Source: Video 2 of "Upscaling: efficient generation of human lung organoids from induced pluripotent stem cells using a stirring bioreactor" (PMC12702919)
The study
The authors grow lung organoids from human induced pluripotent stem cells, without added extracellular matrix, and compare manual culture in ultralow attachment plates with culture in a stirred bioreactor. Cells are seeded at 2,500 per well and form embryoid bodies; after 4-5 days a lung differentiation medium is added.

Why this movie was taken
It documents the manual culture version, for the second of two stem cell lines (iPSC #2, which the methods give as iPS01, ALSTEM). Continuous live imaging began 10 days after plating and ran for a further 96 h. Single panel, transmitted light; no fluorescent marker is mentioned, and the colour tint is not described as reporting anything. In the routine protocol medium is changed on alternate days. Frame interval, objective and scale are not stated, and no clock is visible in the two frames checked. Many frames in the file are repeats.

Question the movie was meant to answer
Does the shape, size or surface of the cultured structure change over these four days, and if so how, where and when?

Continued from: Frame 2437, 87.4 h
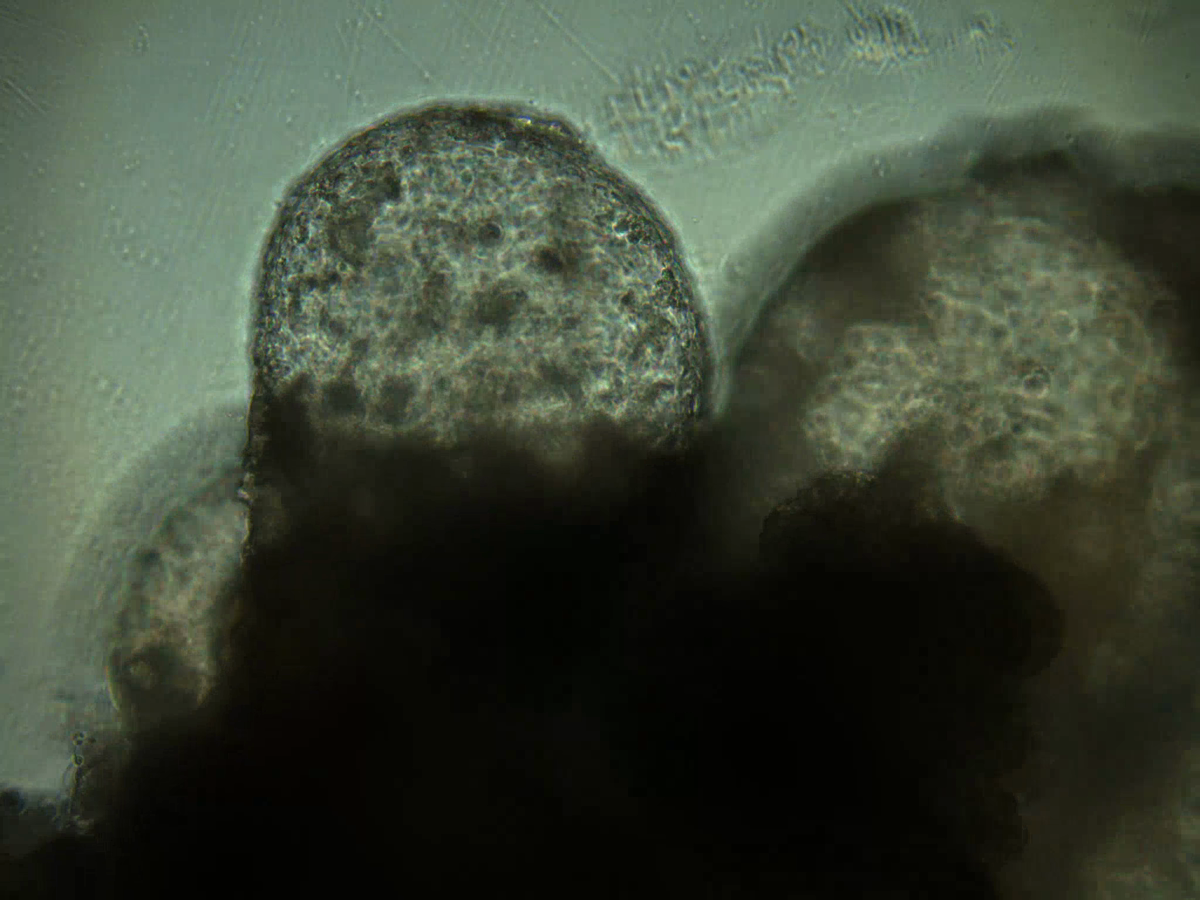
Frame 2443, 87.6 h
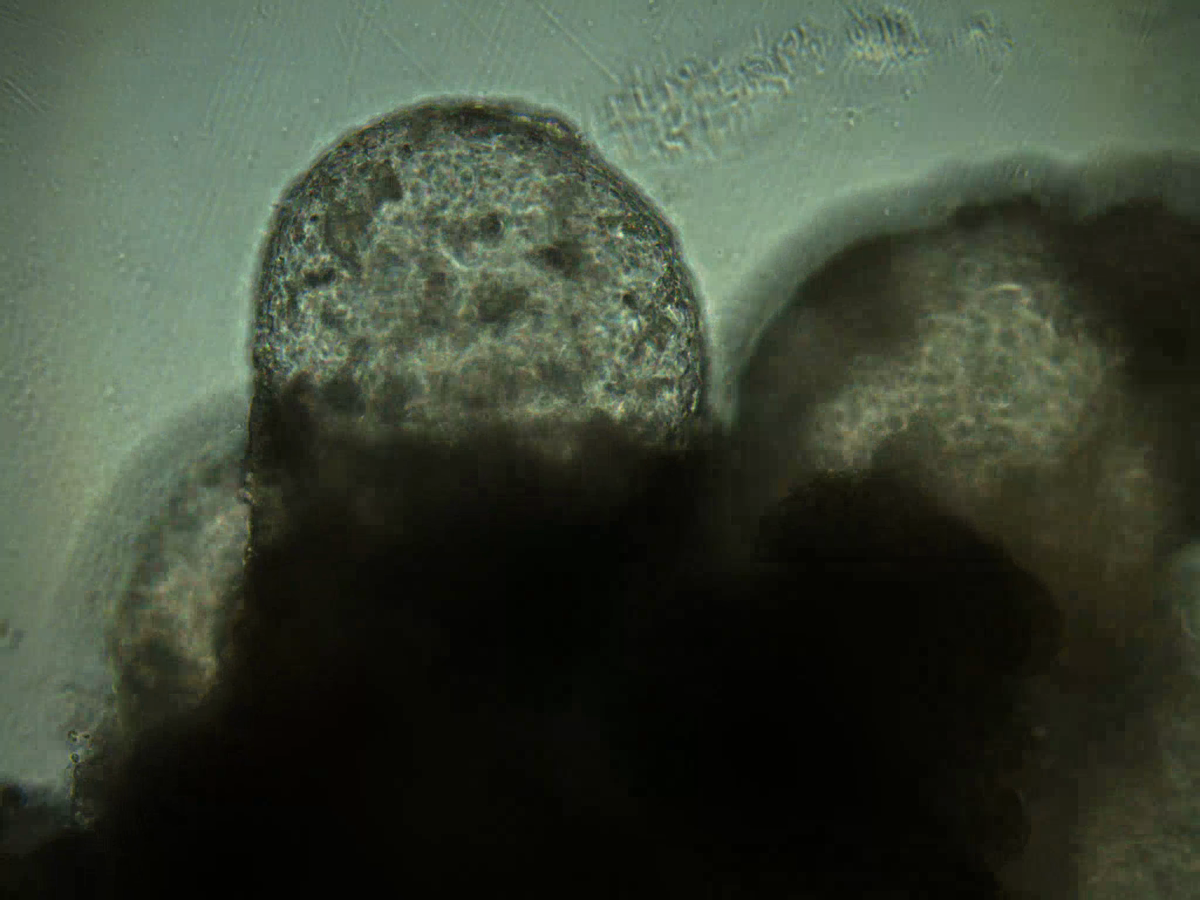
The largest dome partly collapses, most likely by losing fluid. Between two successive images about 20 minutes apart its front margin drops toward the core by roughly a tenth of the dome's visible height, while the core tip stays almost still. The slow retreat in the last interval may have been the start of this leak. The clear cobblestone area shrinks inside a widening dark border, and its rounded outlines look smaller and more crowded, as expected if a stretched wall slackens and thickens. A bright arc near its front could be a fold. The ring-like body is no longer distinct, so the wall also shifted in depth, and tilt may add to the shortening. No breach is visible.

The smaller dome keeps its size and edges slightly forward. This supports my suggestion of separate fluid spaces, now with the roles reversed from 80.7 h. The rear bulge keeps its outline, although its dark basal lump becomes less distinct.

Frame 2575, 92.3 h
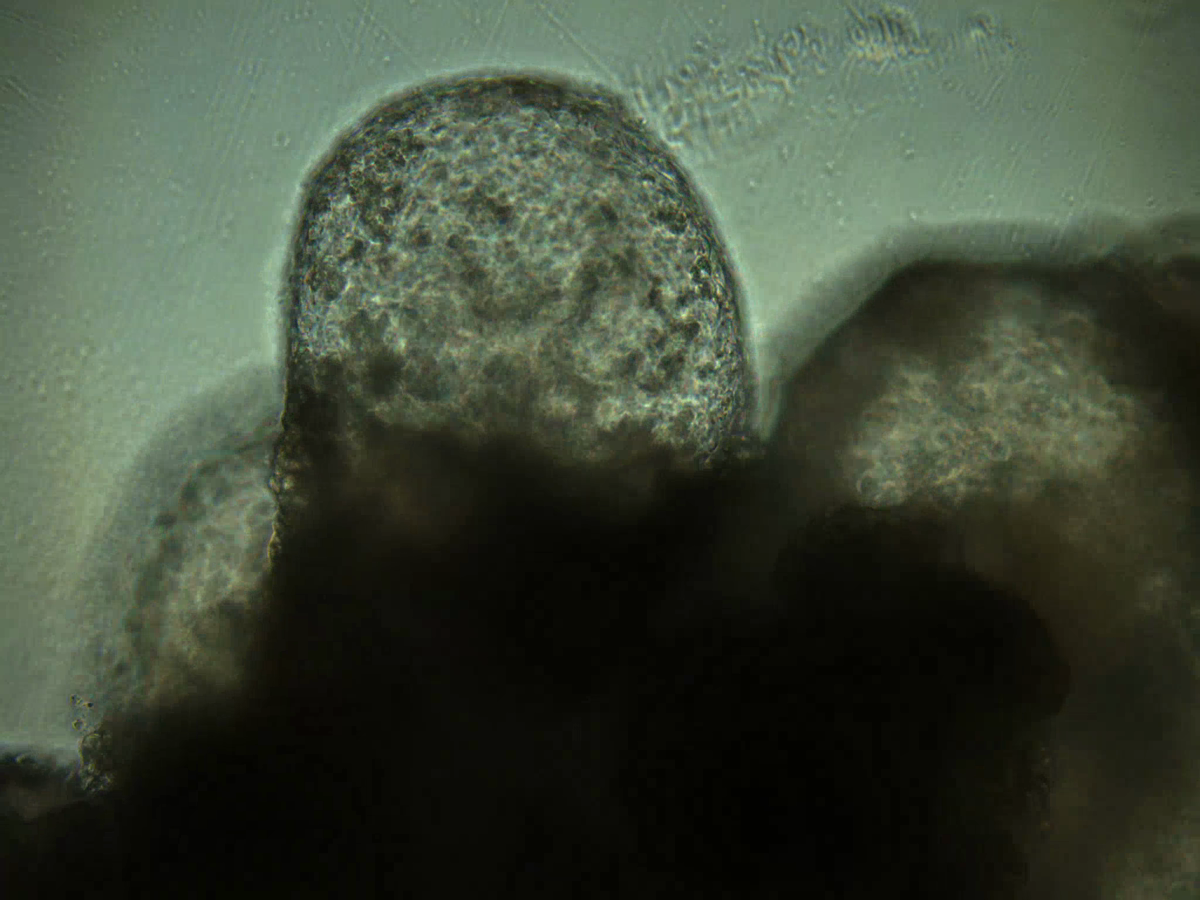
The two large domes now follow opposite courses: the largest sinks further while the smaller lobe's dome holds its size and gains a little. The largest dome's front margin drops again in the first new image, is nearly still from about 88.3 to 90.4 h, then retreats about as far again by the end. The core tip retreats roughly half as much, mostly in the later part, so rotation explains much of the movement and not all of it. Its rounded profile becomes a straight shoulder and a flattened front, as expected of a wall under little internal pressure, although tilt could alter the profile. Cobblestone outlines persist, arguing against gross wall breakdown, but re-expansion is not evident. A ring-like body, perhaps a rounded cell or vesicle, appears where the pale area meets the core.

The smaller dome widens by only 1–2%, while its tip moves forward together with the rear bulge, so much of that advance is the turn. Its ledge smooths out and its large outer dark patches break up, consistent with a fold being stretched flat by slow fluid entry. Paler tissue also extends into its cleft-side base. The basal lump of the rear bulge fades.

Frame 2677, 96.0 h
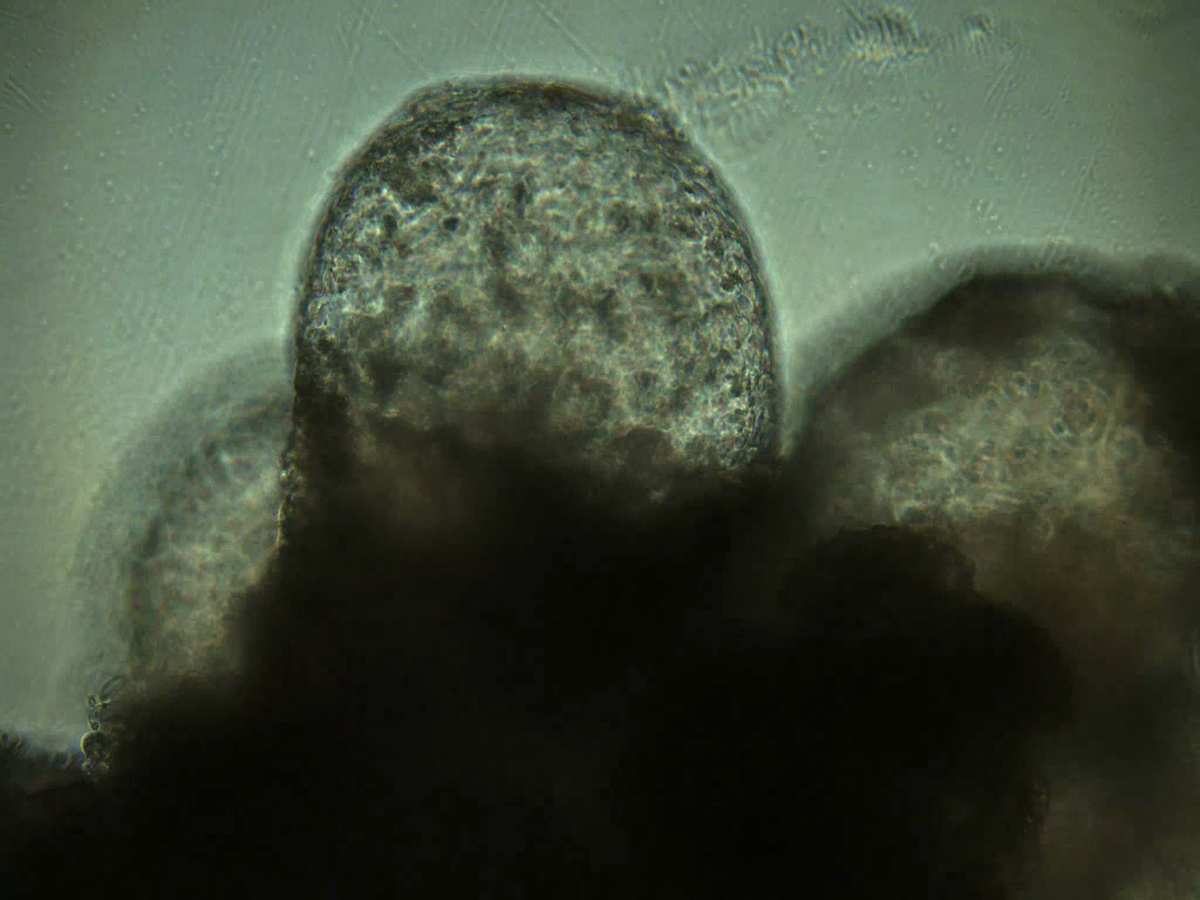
The organoid first shifts, then settles while the smaller lobe's dome keeps slowly inflating. Until about 93.7 h this dome slides toward the cleft and widens by less than 2%. The largest dome's front margin retreats further than the core tip over the same time, so this dome still shortens in projection, by tilt or slackening, besides moving with the body. From about 93.7 h the smaller dome widens by roughly 2% at nearly constant tip height, consistent with continued slow fluid entry. Its outer shoulder slopes more and dark patches regroup there, perhaps through tilt or wall folding.

The largest dome stops retreating after about 93.7 h, and its flattened front rounds again. The flattening I linked to low pressure was therefore at least partly a change of view, although slight refilling is possible. The rear bulge moves forward until about 94 h and stays smooth, with round, probably shed cells below it.

Over four days, a dense, lobed mass has thus gained several pale domes that swell and sometimes shrink, probably around fluid. Neither lumens nor lung identity can be confirmed here.

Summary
Human iPSC-derived cells, held together by their own adhesions on plastic they cannot grip, began day 10 as a dense, two-lobed mass with a fine, bumpy rim. The early changes were mostly rolling or settling. By 17 h opposite margins were moving outward, and from about 18 h pale, translucent tissue spread beyond the dense core. By 30.6 h both lobes carried broad pale domes, and a smooth, cyst-like swelling joined them from 48–50 h. After 60 h the largest dome showed a cobblestone-like pattern. A rear bulge rose from about 67 h, withdrew, and re-emerged from about 84 h.

The smaller lobe's dome collapsed abruptly at about 43.1 h and again, less strongly, at about 80.7 h, and re-expanded over hours each time. The largest dome sank sharply at about 87.5 h and did not clearly recover. Fluid secretion into closed spaces, with occasional leaks, probably drives this, alongside cell growth. The unanchored mass also slid, turned and tilted, notably near 59, 70.3 and 74 h, which accounts for part of the apparent change.

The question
Yes: shape, visible size and surface all change. A compact, nearly opaque two-lobed body (0.0 h) gains pale domes at the ends of both lobes (30.6 h), then swellings on the larger lobe's outer flank and behind the smaller lobe (70.4 h). The smaller lobe's bumpy rim becomes a tall, mottled, translucent dome (86.5 and 96.0 h), while the dense core remains.

The movie answers this clearly for shape and surface, but only partly for size. The organoid extends out of view, turns and tilts, and there is no scale, so total volume cannot be measured. New images come only about every 20 minutes, so the true speed of the abrupt steps is unknown. It shows one organoid, and neither lumens nor lung identity.

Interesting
The smaller dome shrinks within one gap between images, by about 15% in radius at 43.1 h and nearly a tenth in width at 80.7 h, then recovers over hours. This could be a pressure-driven leak followed by renewed secretion. I am moderately confident: at 43.1 h the dense core and the plate hardly move, so tilt explains little, but the core does shift at 80.7 h and a disturbance of the medium cannot be excluded. Dextran added to the medium, faster volumetric imaging and CFTR inhibition would test it.

The smaller and largest domes shrink at different times (43.1 and 80.7 h versus 87.5 h), suggesting separate fluid spaces. I am moderately to weakly confident, as foreshortening could mask a shared change. Dye injected into one dome should stay there if they are separate.

Domes arise at several sites while the core stays opaque. Perhaps secretory epithelium stretches locally while a compact, possibly mesenchymal or dying, core does not. The contrast is clear, but its cause is a guess. Sections stained for E-cadherin, ZO-1, NKX2-1, vimentin and cleaved caspase-3 would identify the tissues; NKX2-1 alone would not prove lung identity, so FOXA2 and surfactant markers should be added.

